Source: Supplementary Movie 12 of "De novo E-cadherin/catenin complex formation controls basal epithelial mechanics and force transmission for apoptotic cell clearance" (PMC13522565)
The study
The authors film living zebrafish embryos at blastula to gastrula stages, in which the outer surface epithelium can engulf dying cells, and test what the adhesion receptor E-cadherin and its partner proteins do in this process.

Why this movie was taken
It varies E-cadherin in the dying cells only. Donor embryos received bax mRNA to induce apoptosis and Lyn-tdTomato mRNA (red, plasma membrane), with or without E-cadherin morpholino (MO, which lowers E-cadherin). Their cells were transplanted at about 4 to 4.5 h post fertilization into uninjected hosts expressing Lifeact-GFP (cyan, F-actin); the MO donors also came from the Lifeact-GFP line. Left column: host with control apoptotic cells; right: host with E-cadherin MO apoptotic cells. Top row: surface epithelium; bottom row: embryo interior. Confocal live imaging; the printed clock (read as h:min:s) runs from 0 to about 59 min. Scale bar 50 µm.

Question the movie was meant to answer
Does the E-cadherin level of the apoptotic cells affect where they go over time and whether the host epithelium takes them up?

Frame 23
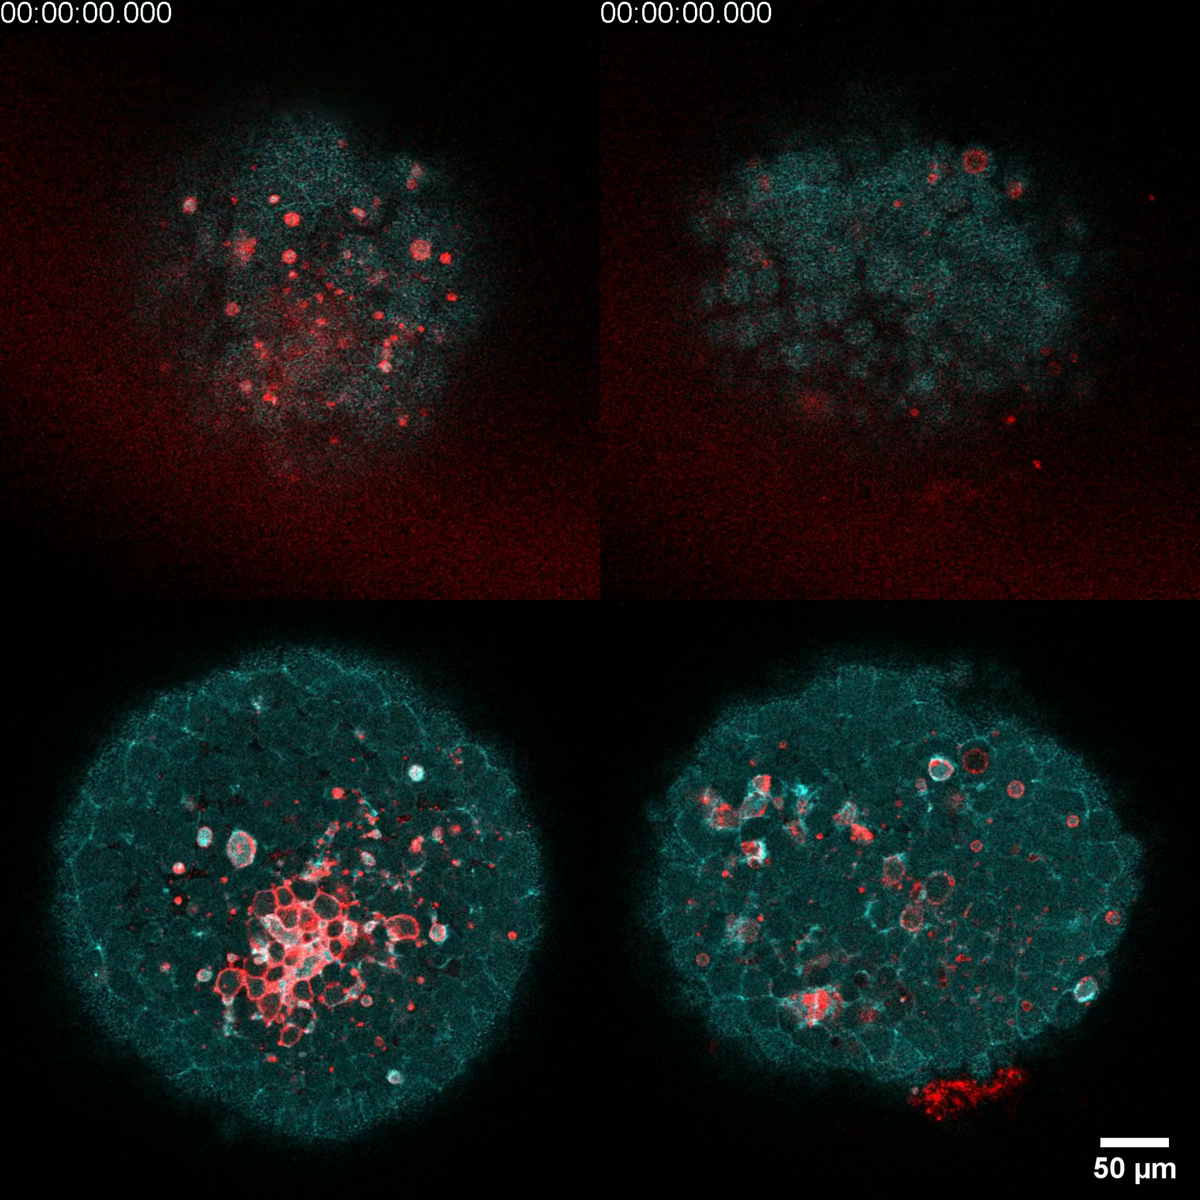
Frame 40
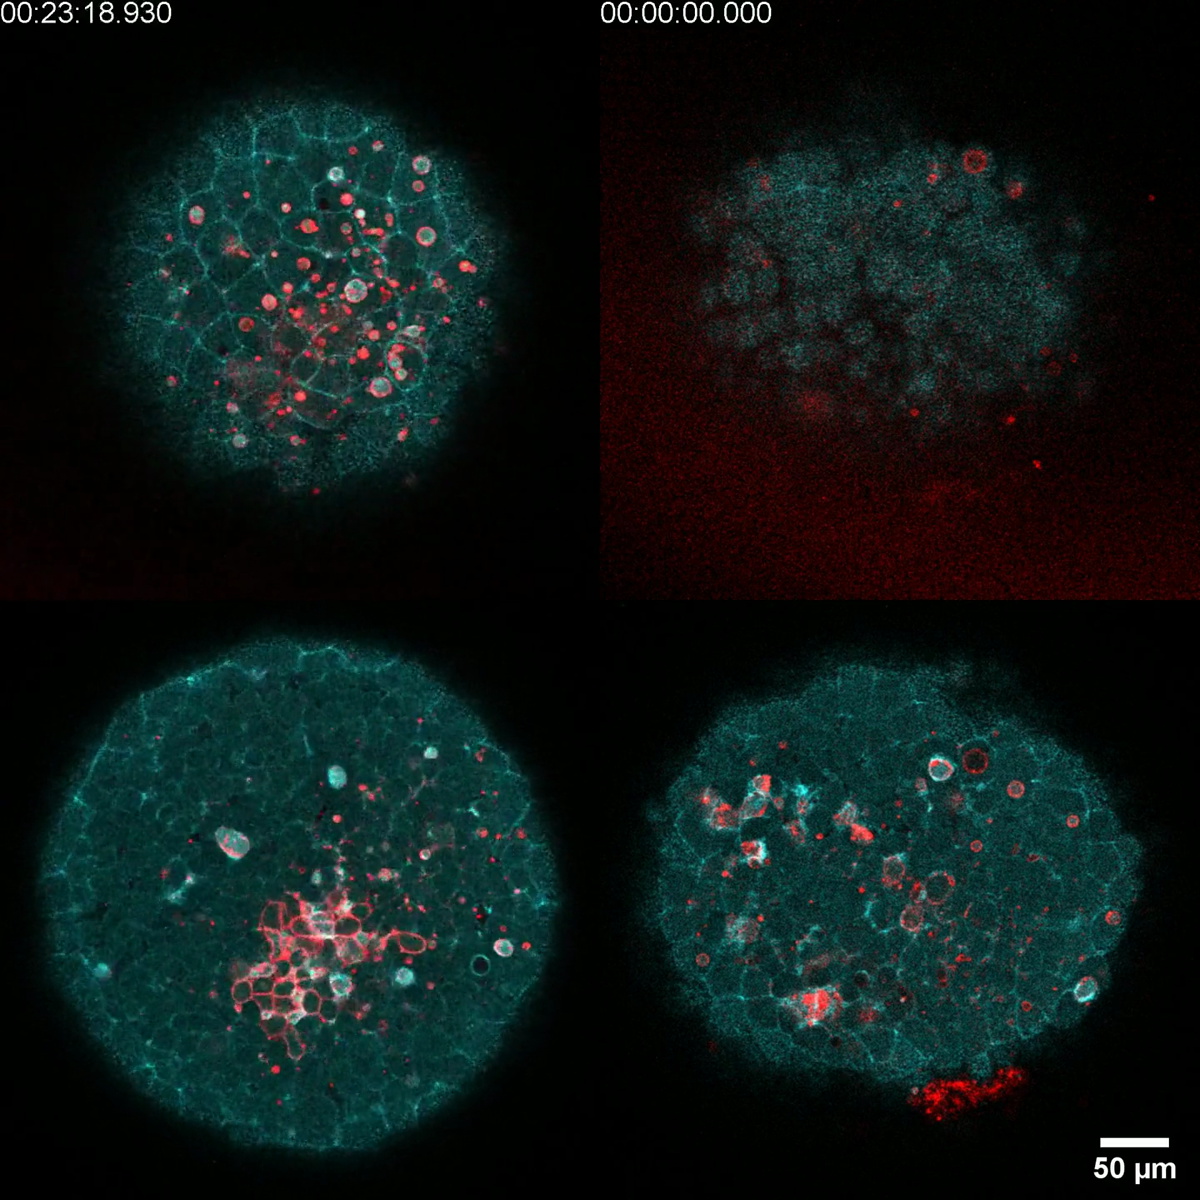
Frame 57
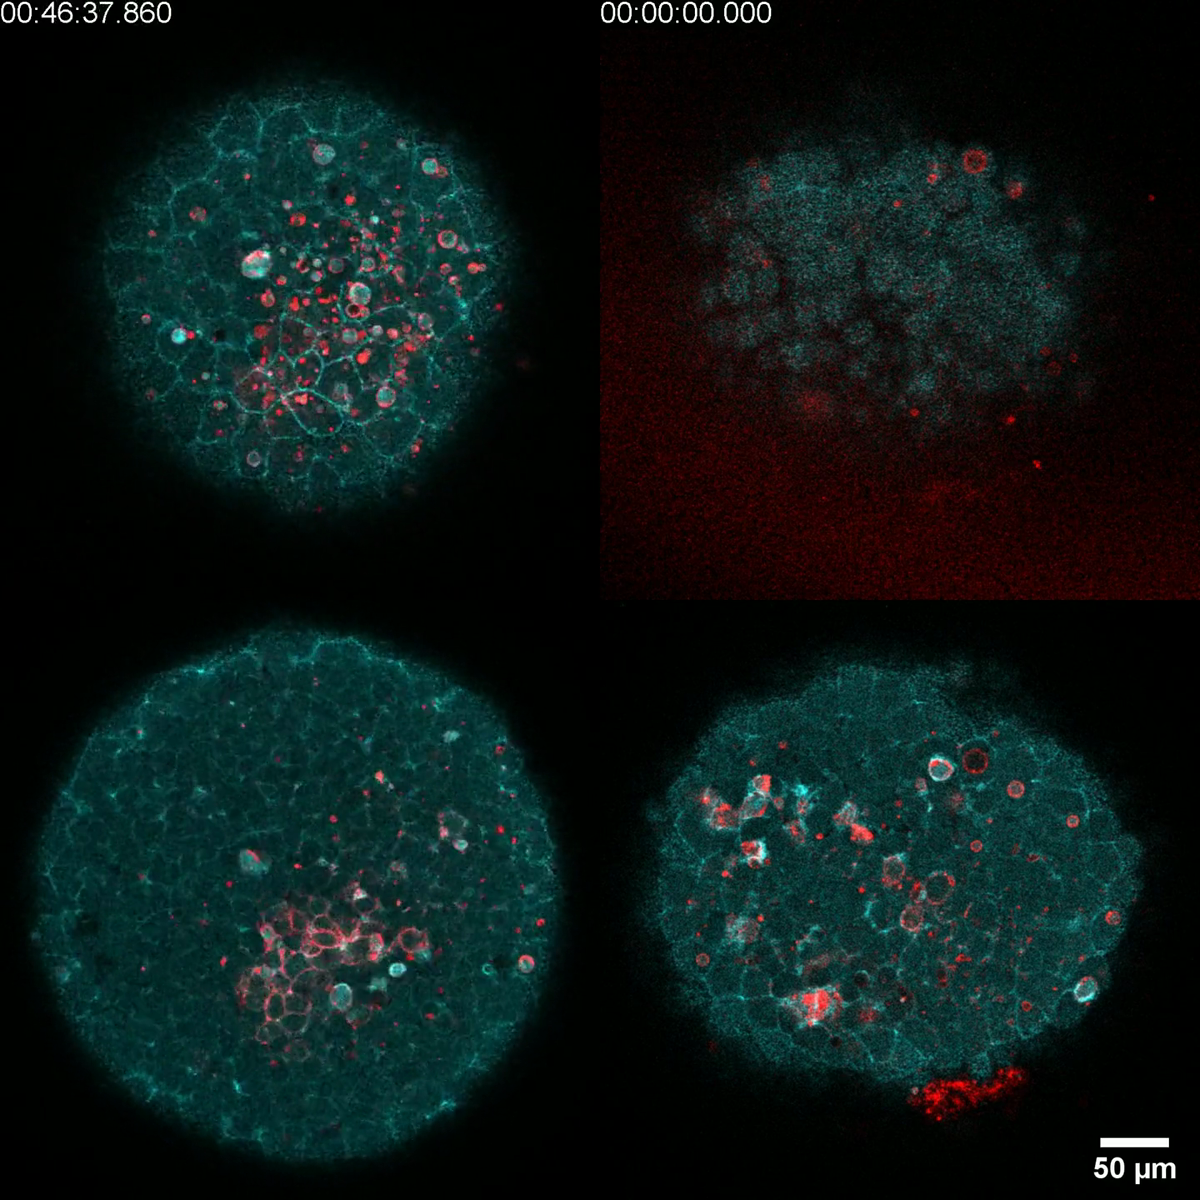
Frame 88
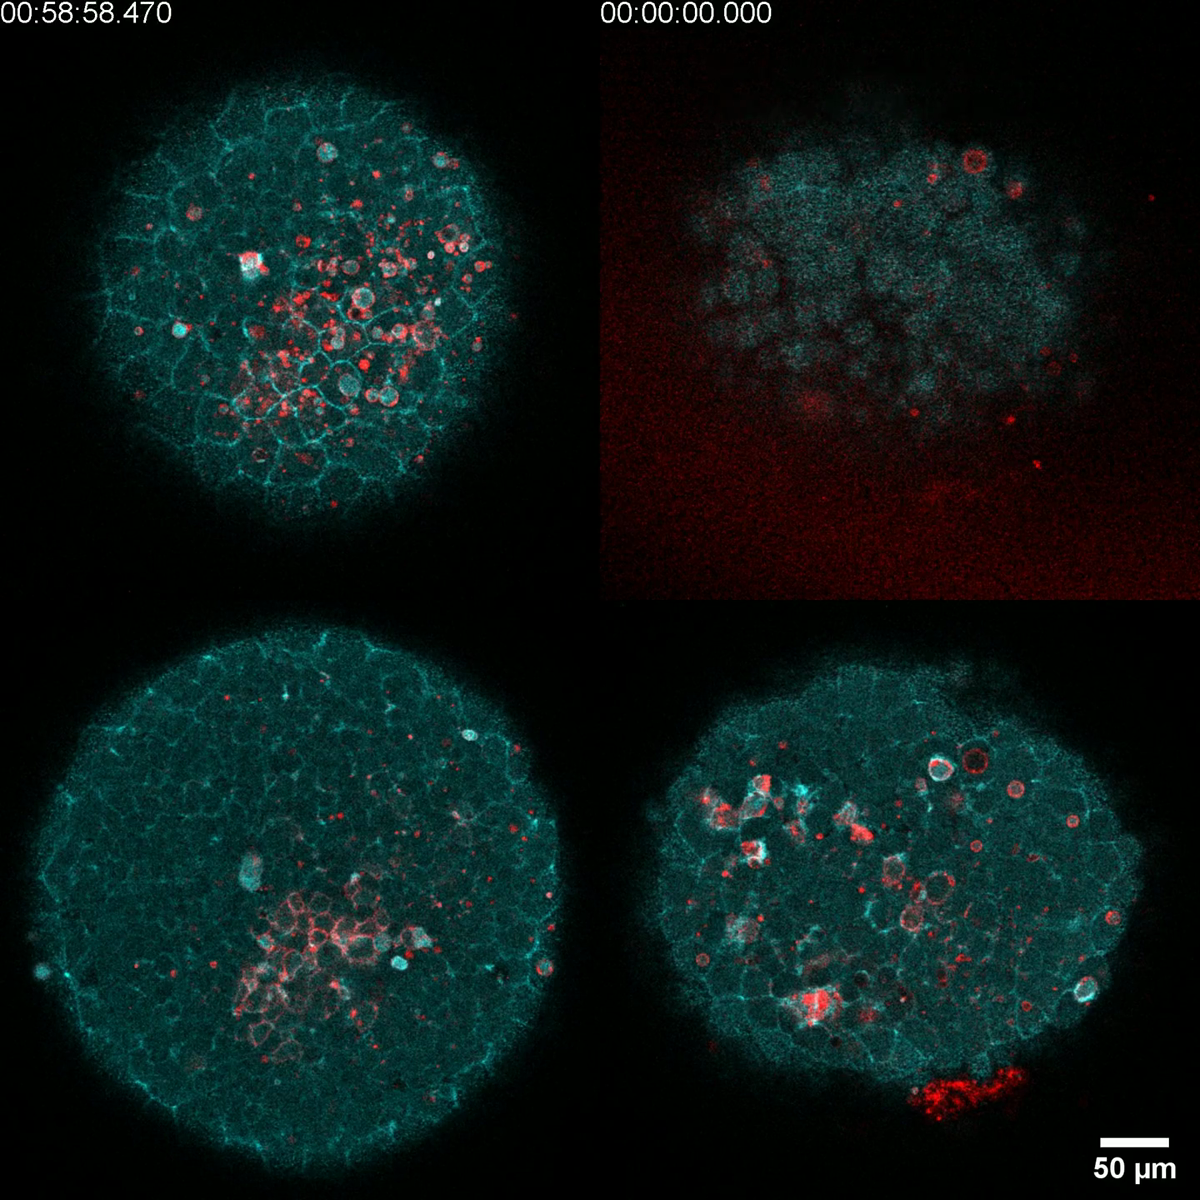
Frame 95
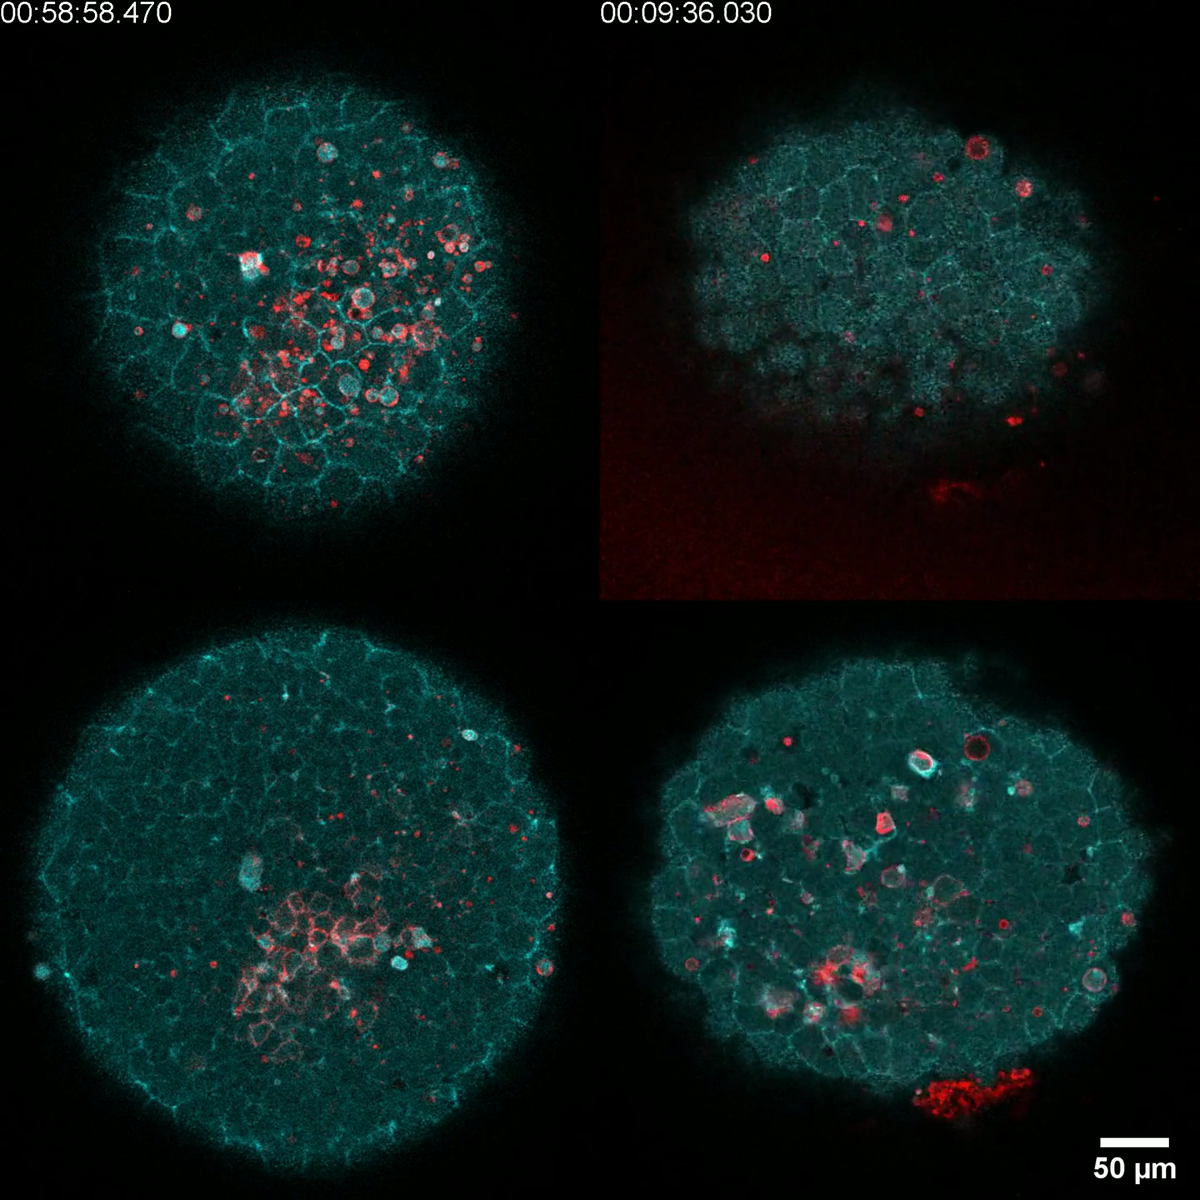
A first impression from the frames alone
Lifeact-rich bodies with little donor membrane in the host whose donors are not stated to carry Lifeact. Seen: several compact cell-sized bodies in the control host are much richer in Lifeact than neighbouring host cells but have little Lyn-tdTomato. Some later appear at the epithelial level. The background says only that the MO donors came from the Lifeact line, so donor actin is not the only explanation in this host. Inference: they could be host deep cells dying near the graft (bystander death), host cells that engulfed donor pieces and rounded up, or corpses thickly coated by host actin. If the control donors also carried Lifeact, they are simply contracting donors. The first two options would mean that deep cells join in the death or the clearance.

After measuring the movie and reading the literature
The bright actin bodies are probably dying donor cells
The actin-rich bodies seen away from the transplant nearly all carry the red donor label, and the transplanted cells themselves bring the green actin reporter, so the bodies are most simply dying donor cells rather than host cells joining in the death or the clearance.

Three tests that could settle this cannot be run here: there is no death reporter, no host membrane label, and no tracing of each body to a cluster cell in a single plane at 82 s. One test that was run, edge against core red, came out against a simple donor-ring picture: red relative to green was higher at the edge in only 84 of 213 body-frames.

The first reader saw actin-rich bodies with little donor membrane and asked whether host deep cells were dying or eating. The bodies exist: through frames 24-66, the running part of the control panel, they are two to three times as green as the host interior.

The red is not missing. Host cortical actin shows some red too, so I subtracted that relation. Excess red then remains in 254 of 293 interior detections and in most frames of 24 of 26 interior tracks and 14 of 14 epithelial-level tracks. Of the two weak tracks one carries visible red and one, at the rim, cannot be assigned; some brief low-red detections are host-like actin arms. Red halves over the clip, which makes late bodies look cyan.

The green arrives with the donors. If donors lacked Lifeact, red-ringed donor cells should be dark inside. None of 166 lumen-frames fell below the host 5th percentile (median 1.12 times host), while dark gaps in the same frames read about half of host. The morphant panel, with stated Lifeact donors, gave 13 of 17 green lumens. The legends of Fig. 4 and Movie 12 place all embryos in the Lifeact line; Methods name it only for morphant donors, which is where the question came from.

Other movies mostly agree. In Movie 10's control embryo 318 of 387 Lifeact-bright detections carry excess red; 69 do not, so low-red bodies also occur without a transplant. A Lifeact host given lipid aggregates has fewer compact bodies, with the gap narrowing at a loose threshold, and shows irregular actin at targets.

The best account, at about 88%, is that most of these bodies in this one embryo are donor cells or fragments carrying their own Lifeact. That they are contracting is inferred. Engulfment of donor pieces by host deep cells, or rare bystander death, remains possible at about 6% for a minority of bodies. The practical point is narrow: in this movie Lifeact signal on a target cannot be credited to the host alone. The main Fig. 4 image was not available.

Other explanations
Host deep cells that engulfed donor pieces: red inside rather than at the edge, which is the commoner pattern (129 of 213 body-frames have no edge enrichment), though crumpled or blurred corpses would give the same; about 0.05. Host actin coating of Lifeact-free corpses: contradicted as the main account by green donor lumens, but host cups and arms do exist and explain some elongated low-red detections; about 0.04. Bystander death of host deep cells: predicts green bodies without red; at most 2 of 26 tracks, of which one is open; about 0.02. Red only by bleed-through: not enough for 254 of 293 interior detections; about 0.01.

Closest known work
PMC13522565 (opened): same movie and assay; its legends supply the donor line that explains the finding. Left over: only the measurement that donor cells and their bodies carry green in this movie. PMC8085119 (not opened, abstract): apoptotic cells in mouse blastocysts eliminated by neighbouring blastomeres; bears on the engulfment rival, different organism. PMC6749264 and PMC5348499 (not opened, listings): actomyosin contraction in apoptotic cultured or neuronal cells; no embryo transplant. The group's earlier 2021 paper, cited in the review file, was not found in the search.

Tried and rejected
My first report said red often forms a ring; the edge-against-core test came out against that as a general claim (84 of 213) and it is withdrawn. The random-patch test includes red debris, so the rim-corrected tracked test is the main one. Centre-only red was low in 28 of 213. The first lipid count used an assumed bar of 72 px; it was rerun with 66 px at three thresholds: at the loosest (1.6) the ranges nearly meet (6.1-12.2 against 0-5.6), and at 2.0 they are 2.0-9.4 against 0-1.4; depth and magnification differ too. Two entries of the first report are corrected: a mistyped paper id, and the 'artefact' label, since the bodies are real.

